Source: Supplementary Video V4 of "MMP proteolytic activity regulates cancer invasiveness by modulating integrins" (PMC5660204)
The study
The authors culture human cancer cell lines on collagen I-coated polyacrylamide gels of different stiffness, block matrix metalloproteinases (MMPs, enzymes that cut extracellular matrix) with the broad-spectrum inhibitor GM6001, and measure cell shape, adhesion, movement and mechanics.

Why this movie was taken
It belongs to a set of random 2D motility movies of two lines, MDA-MB-231 and HT-1080, each untreated, given the solvent DMSO, or given GM6001. This one shows untreated HT-1080 cells, a line the authors describe as highly invasive, on a stiff gel (4.6 kPa). Cells were sparsely seeded and left about 8 h before filming. It is a single-panel greyscale transmitted-light view (20x objective) with no fluorescent marker. The coloured dots and lines are overlays from manual tracking, each following one tracked cell; colours are reused and report no molecule. The methods give one frame every 10 min for 3 h, which fits the 19 frames. No clock is printed. Scale bar 50 µm.

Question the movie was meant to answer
How do untreated HT-1080 cells move on a stiff collagen-coated gel, in speed and in directionality, as a reference for the treated cells?

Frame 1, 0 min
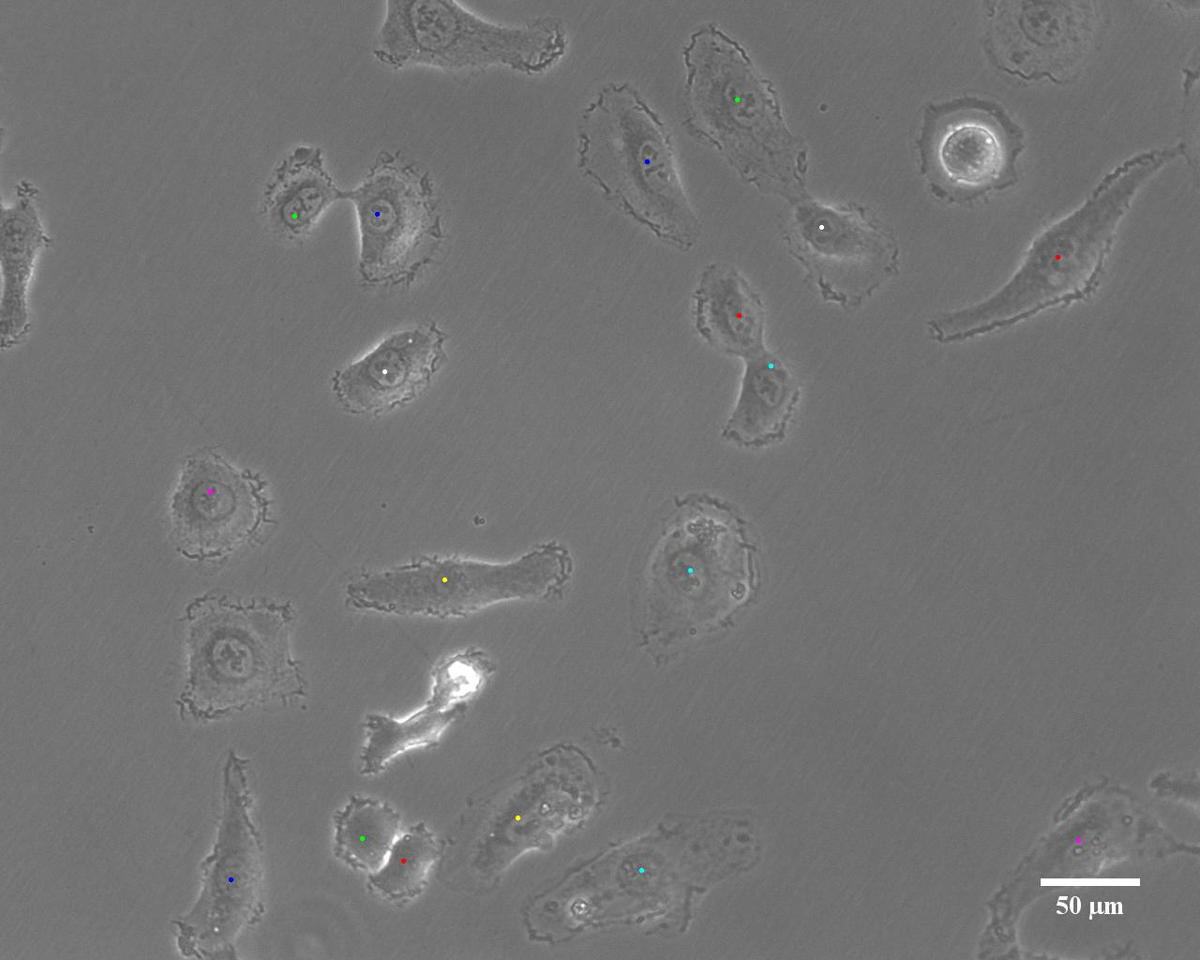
These are HT-1080 fibrosarcoma cells, sparsely seeded so that most crawl as individuals over collagen I bound to a 4.6 kPa gel. Such mesenchymal cells typically move by polymerising actin to push out a lamellipodium, gripping collagen through integrins such as α2β1, and using myosin II to pull the body forward and release the rear. A stiff gel resists that pull, which generally favours strong adhesions and spreading. HT-1080 cells are also known to carry surface MMPs such as MT1-MMP, which can cut collagen and adhesion receptors. With no inhibitor here, the tracks will give the baseline speed and directionality.

After about 8 h the cells have attached and mostly spread, lying so flat that nuclei and nucleoli show through many of them. Jagged, folded margins suggest active ruffling at many edges. Polarity varies: some cells are spindles roughly 100 µm or more long, with a front not yet identifiable, while others are rounded or four-cornered, with ruffles on several sides. A few small paired cells, some joined by narrow bridges, are probably recent daughters, though chance contact is possible. One cell has a thick, bright, rounded body above a spread skirt, perhaps entering or leaving division. Motion cannot be judged yet.

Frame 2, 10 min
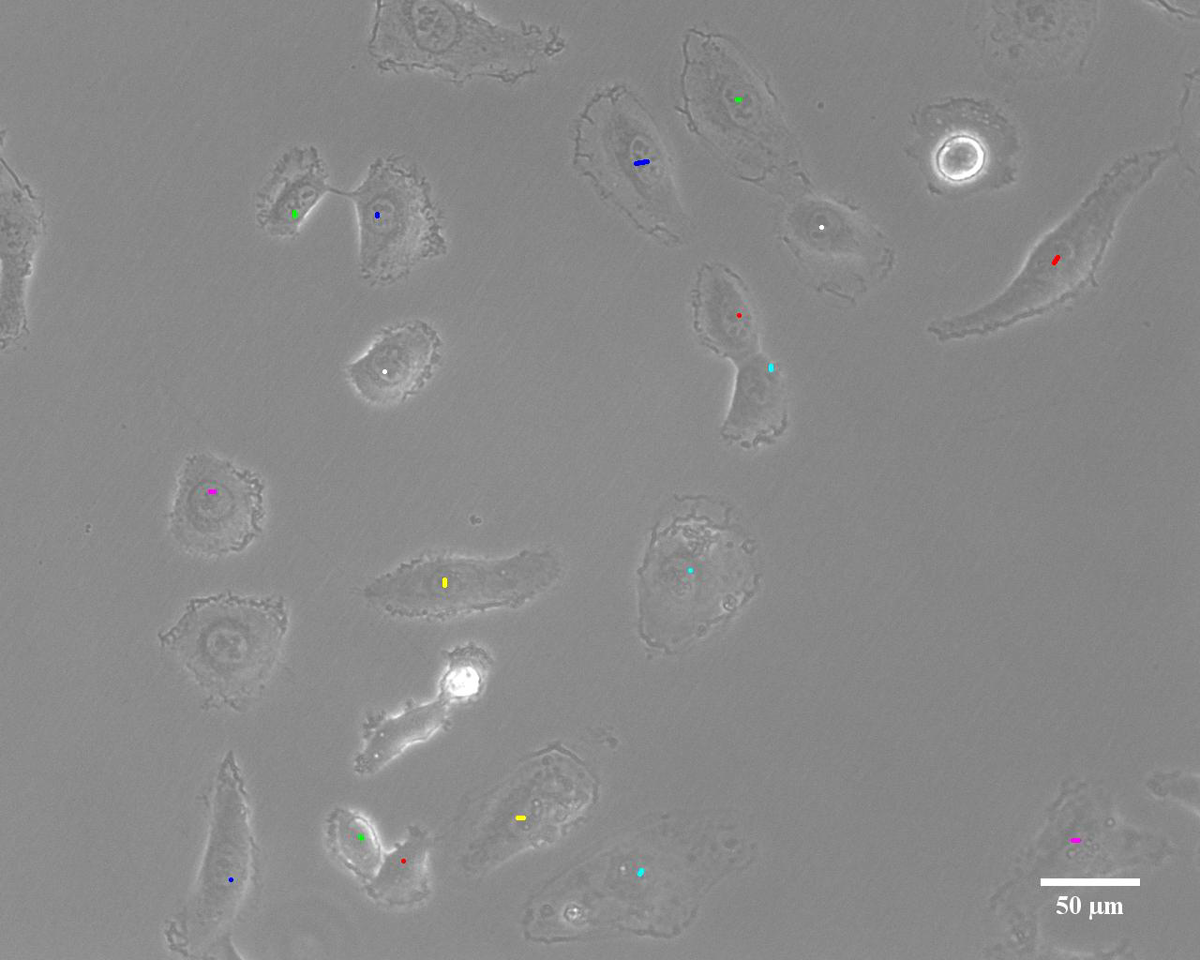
Over these 10 min the HT-1080 cells mostly remodel their edges, and their bodies travel little. Most tracked positions move only a few µm, and since fixed debris also drifts about 2 µm, part of that is not migration. The clearest tracked mover, a tapered cell near the top, has gone roughly 5 µm toward its broad ruffled side.

The four-cornered cell loses its two lower corners and extends one upper corner, and its nucleus follows toward the broad ruffled side. This suggests polarity emerging as rear adhesions release, probably under myosin II tension. The small lone cell below the upper bridged pair pulls in one end by about 10 µm and becomes fan-shaped. The horizontal spindle draws in both ends, so it shortens without choosing a front.

The rounded cell's body is now a tighter, brighter sphere above its persisting skirt. That favours mitotic rounding, but no division is visible. Narrow bridges still join the small pairs.

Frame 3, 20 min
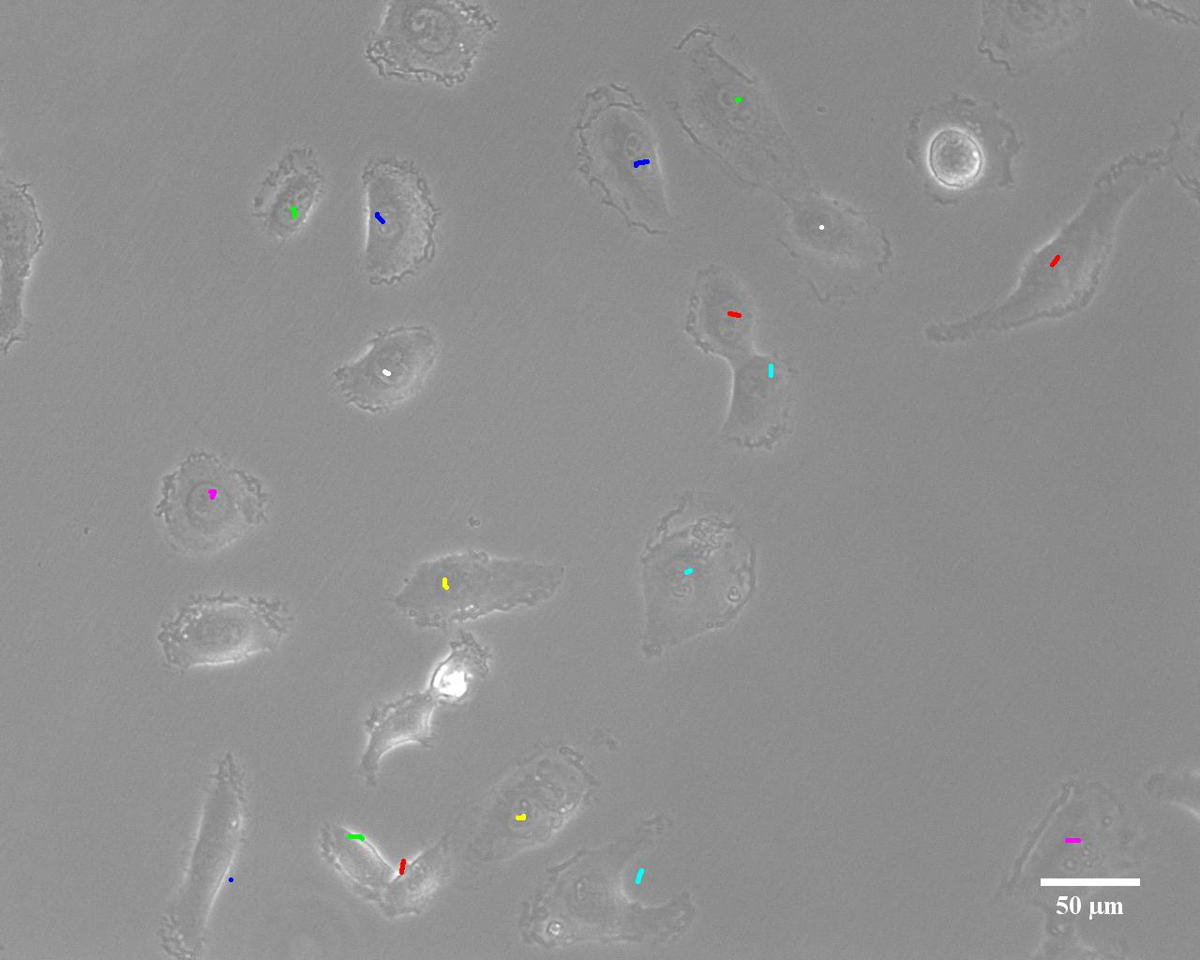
Retraction now dominates: several HT-1080 cells drop large adherent areas while new protrusions advance only a few µm. The four-cornered cell at left pulls in its lower margin by about 20 µm, leaving a smooth, bright, thickened edge; this could be rear release or the start of rounding. The top-edge cell retracts a long extension by roughly 30 µm, and the large bottom cell loses much of one side, leaving a concave edge between two arms. Such arcs suggest actomyosin tension pulling membrane inward between surviving adhesions.

The upper pair's bridge has disappeared. The larger partner keeps the smooth edge toward its neighbour and the ruffles opposite that it already had while bridged, so its polarity did not arise from the separation. Whether this was abscission or broken contact is unclear. The other small pairs remain joined, and the rounded cell remains undivided.

The large bottom cell's track mark now lies outside it, so my earlier reliance on tracks may have understated movement.

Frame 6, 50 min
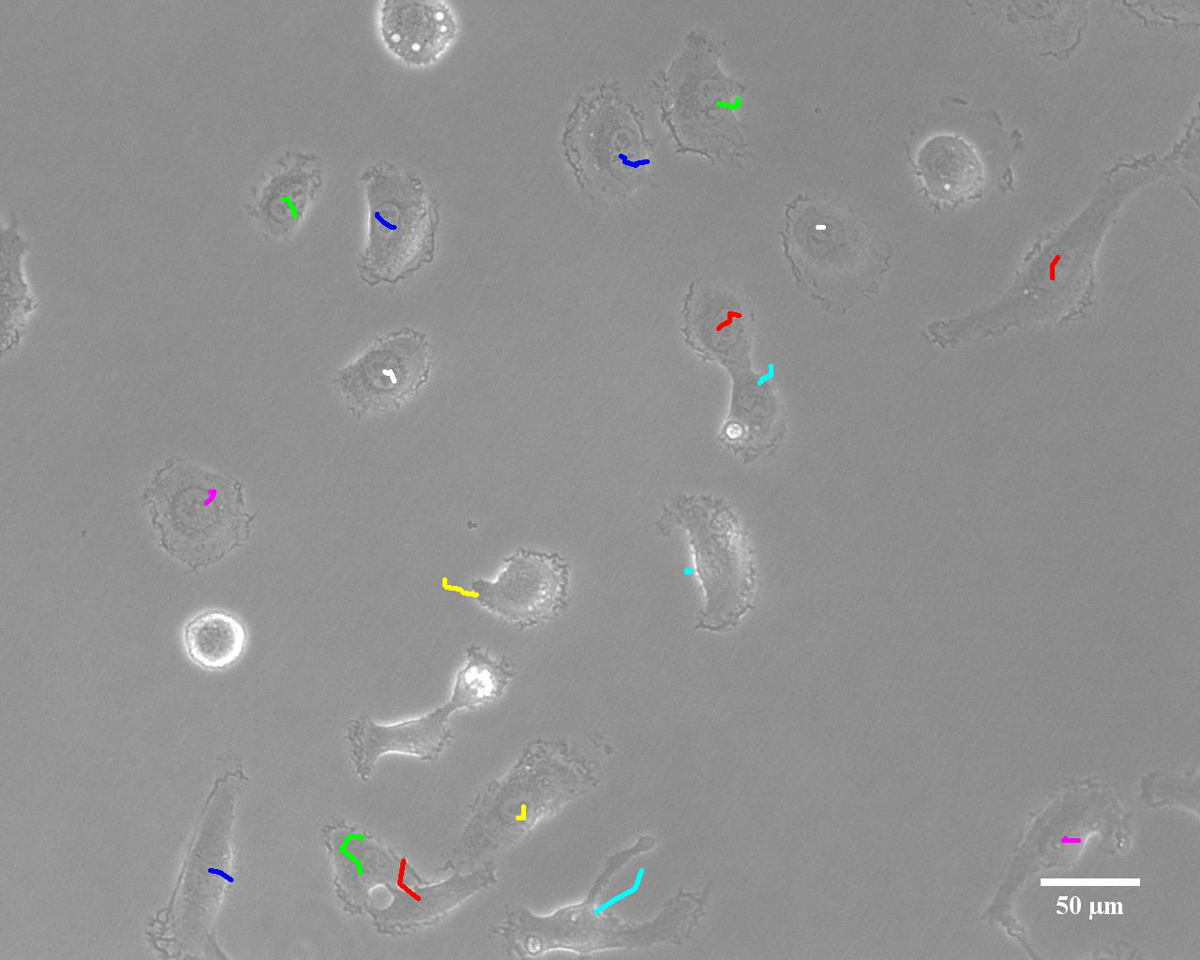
HT-1080 cells now take on front-and-rear shapes mainly by rear collapse. The horizontal spindle drops its left end by nearly 40 µm while its opposite end stays almost fixed, becoming a fan with a short tail. A second broad cell, to the right of that spindle, spreads ruffles nearly all round by 40 min, then clears one flank within 10 min and becomes a crescent. Its fast collapse fits stored actomyosin tension suddenly overcoming adhesions. In the large bottom cell, one arm thins into a tail. Near the top, a long cell draws in its tail and stretches the link to its neighbour into a faint strand at 40 min, which is gone at 50 min; the neighbour stays put. New contact forms too: a broad cell beside the lower pair extends its near end and touches the pair by 30 min, making a three-cell cluster.

The four-cornered cell and the top-edge cell become bright spheres by 40 min, so their earlier retraction was probably the start of rounding. Mitotic entry is likely, since other cells dismantle focal adhesions and round up at that point (PMC9106588), though the top cell's bright vesicles leave stress possible. The first rounded cell dims without dividing, perhaps flattening again, which weakens my mitotic reading.

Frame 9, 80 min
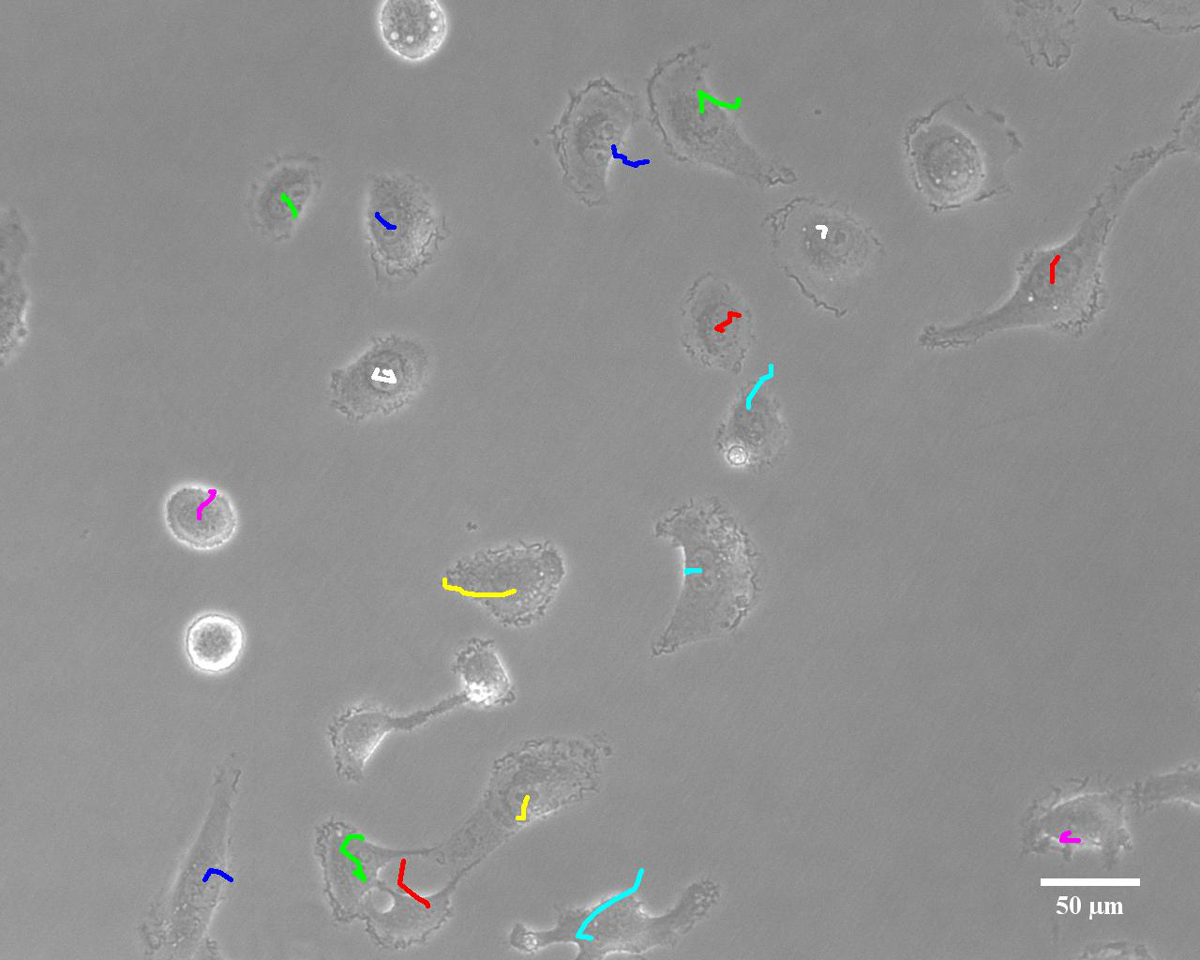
Tail collapse sets shape quickly in these HT-1080 cells but doesn't reliably commit them to a direction. The fan made from the spindle re-extends its rear by roughly 10 µm while its ruffled front stays almost fixed. Its roughly 20 µm track advance is therefore not whole-cell progress. The lower-right cell drops a tail of nearly 50 µm by 60 min and the large bottom cell loses its upright arm by 70 min, yet both re-spread without a clear front. The crescent keeps its concave rear and stretches one horn.

Two small pairs pull on their links. In the pair right of centre, the neck breaks between 70 and 80 min; in the bright pair, the link thins into a strand about 40 µm long as ruffles work at the outer ends, suggesting opposed traction. The lower pair stays joined to its new neighbour.

The cell above the left sphere withdraws its ruffled margin over 30 min and rounds, probably entering mitosis. Both spheres remain undivided, while the first rounded cell clearly flattens without dividing, arguing against mitosis there.

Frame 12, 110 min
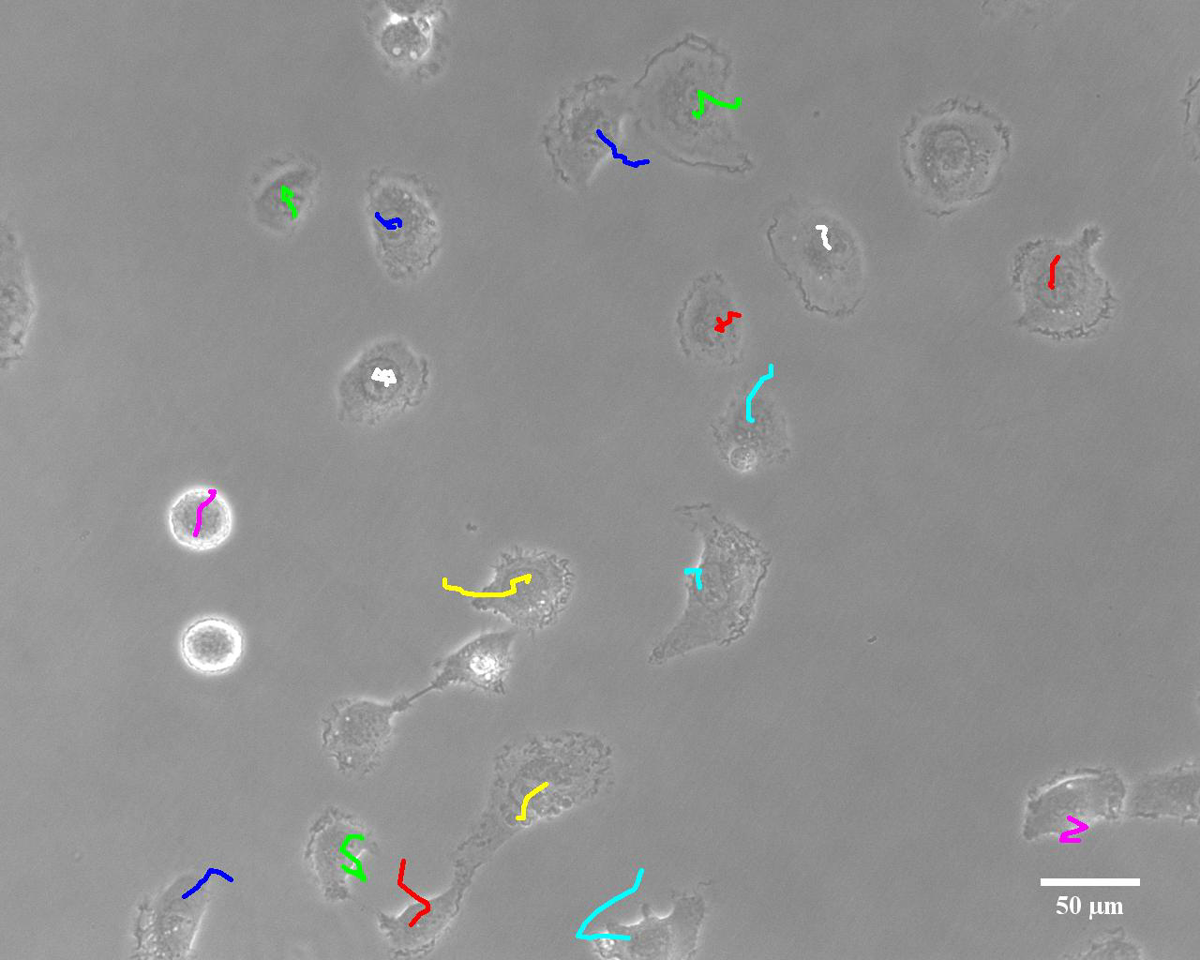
Cell division now explains one rounding event. The top-edge sphere holds until 90 min, and by 100 min it has been replaced by a smaller, vesicle-bearing cell with irregular margins beside a second bright body, partly out of view. Its earlier rounding was therefore probably mitotic, not stress. Neither left sphere divides, but the upper one tightens and brightens.

Elsewhere, tail release keeps outpacing directed travel. The long right-hand cell loses its lower arm and its upper link, and becomes a ruffled disc with its body nearly stationary; opposing tensions probably balanced. The lower-left spindle drops roughly 55 µm of tail, and its track advances about 20 µm away from it. The bottom cell loses its left arm and its track reverses, which lowers directionality.

The three-cell lower cluster partly separates, while near the top the long cell spreads into contact with the tapered cell by 90 min. The bright pair's strand shortens, then thins again, so the two cells still tug at each other. The fan's rear now follows its track, so some of that advance was real.

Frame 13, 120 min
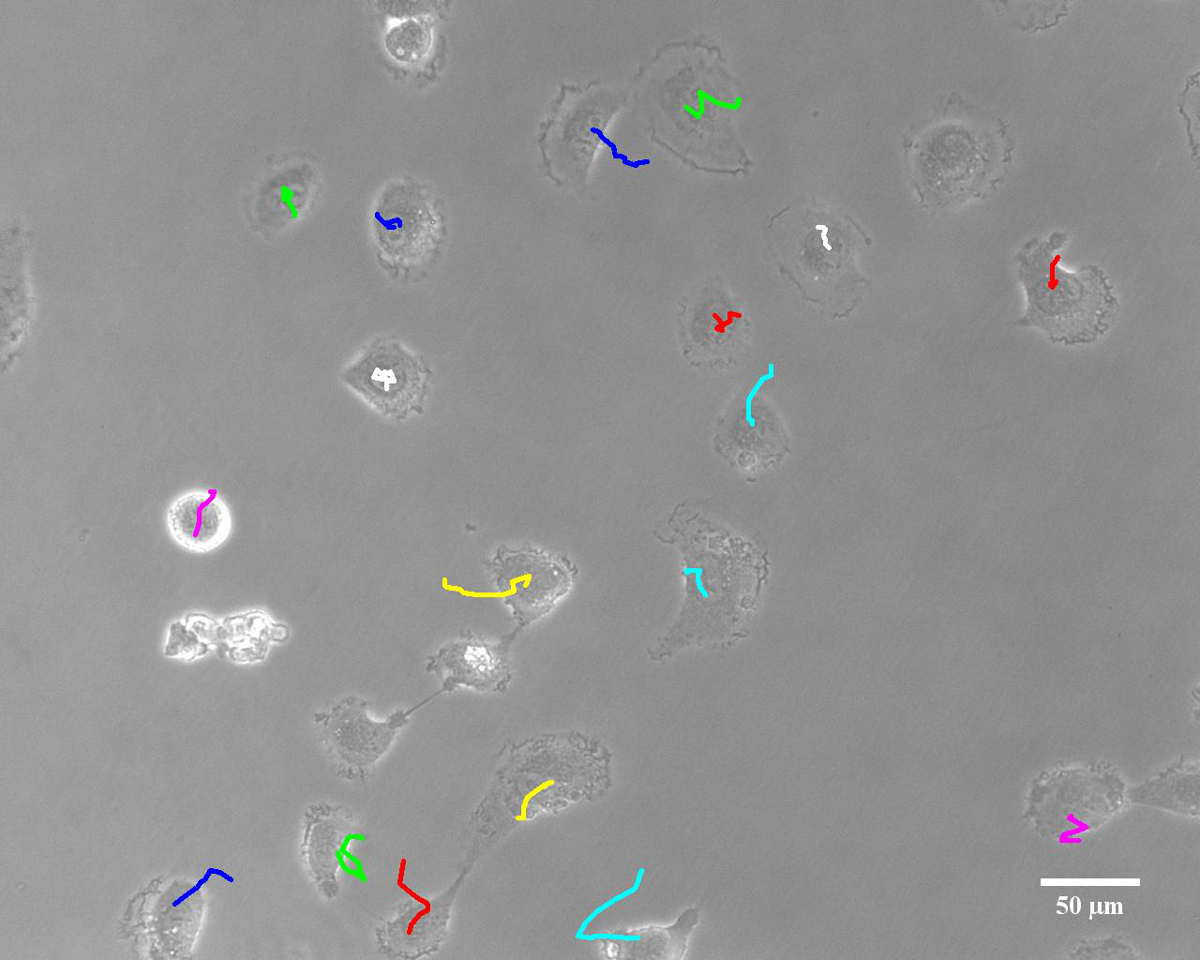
The lower left HT-1080 sphere is now most likely dividing. Round since 40 min, it is replaced within 10 min by two bright, lobed bodies meeting at a narrow waist, together about 60 µm long. This fits an actomyosin ring pinching the middle while cortical pressure pushes blebs outward, as is known in other dividing cells. Apoptotic blebbing could look similar, and re-spreading of both halves would exclude it. Rounding for at least 70 min then came before division. The upper sphere stays round and undivided.

Among crawling cells, contacts thin faster than bodies travel, since most tracks add only a few µm. The lower-right cell's broad contact with its right-hand neighbour narrows to a neck, and in the lower cluster the vacuolated cell's tail to its last partner thins toward a strand. The bright pair's lower cell grows a concave edge ending at their strand, suggesting tension there. The small cell above the spheres gains a pointed end and smooth flanks, perhaps a new rear, though its track still goes nowhere.

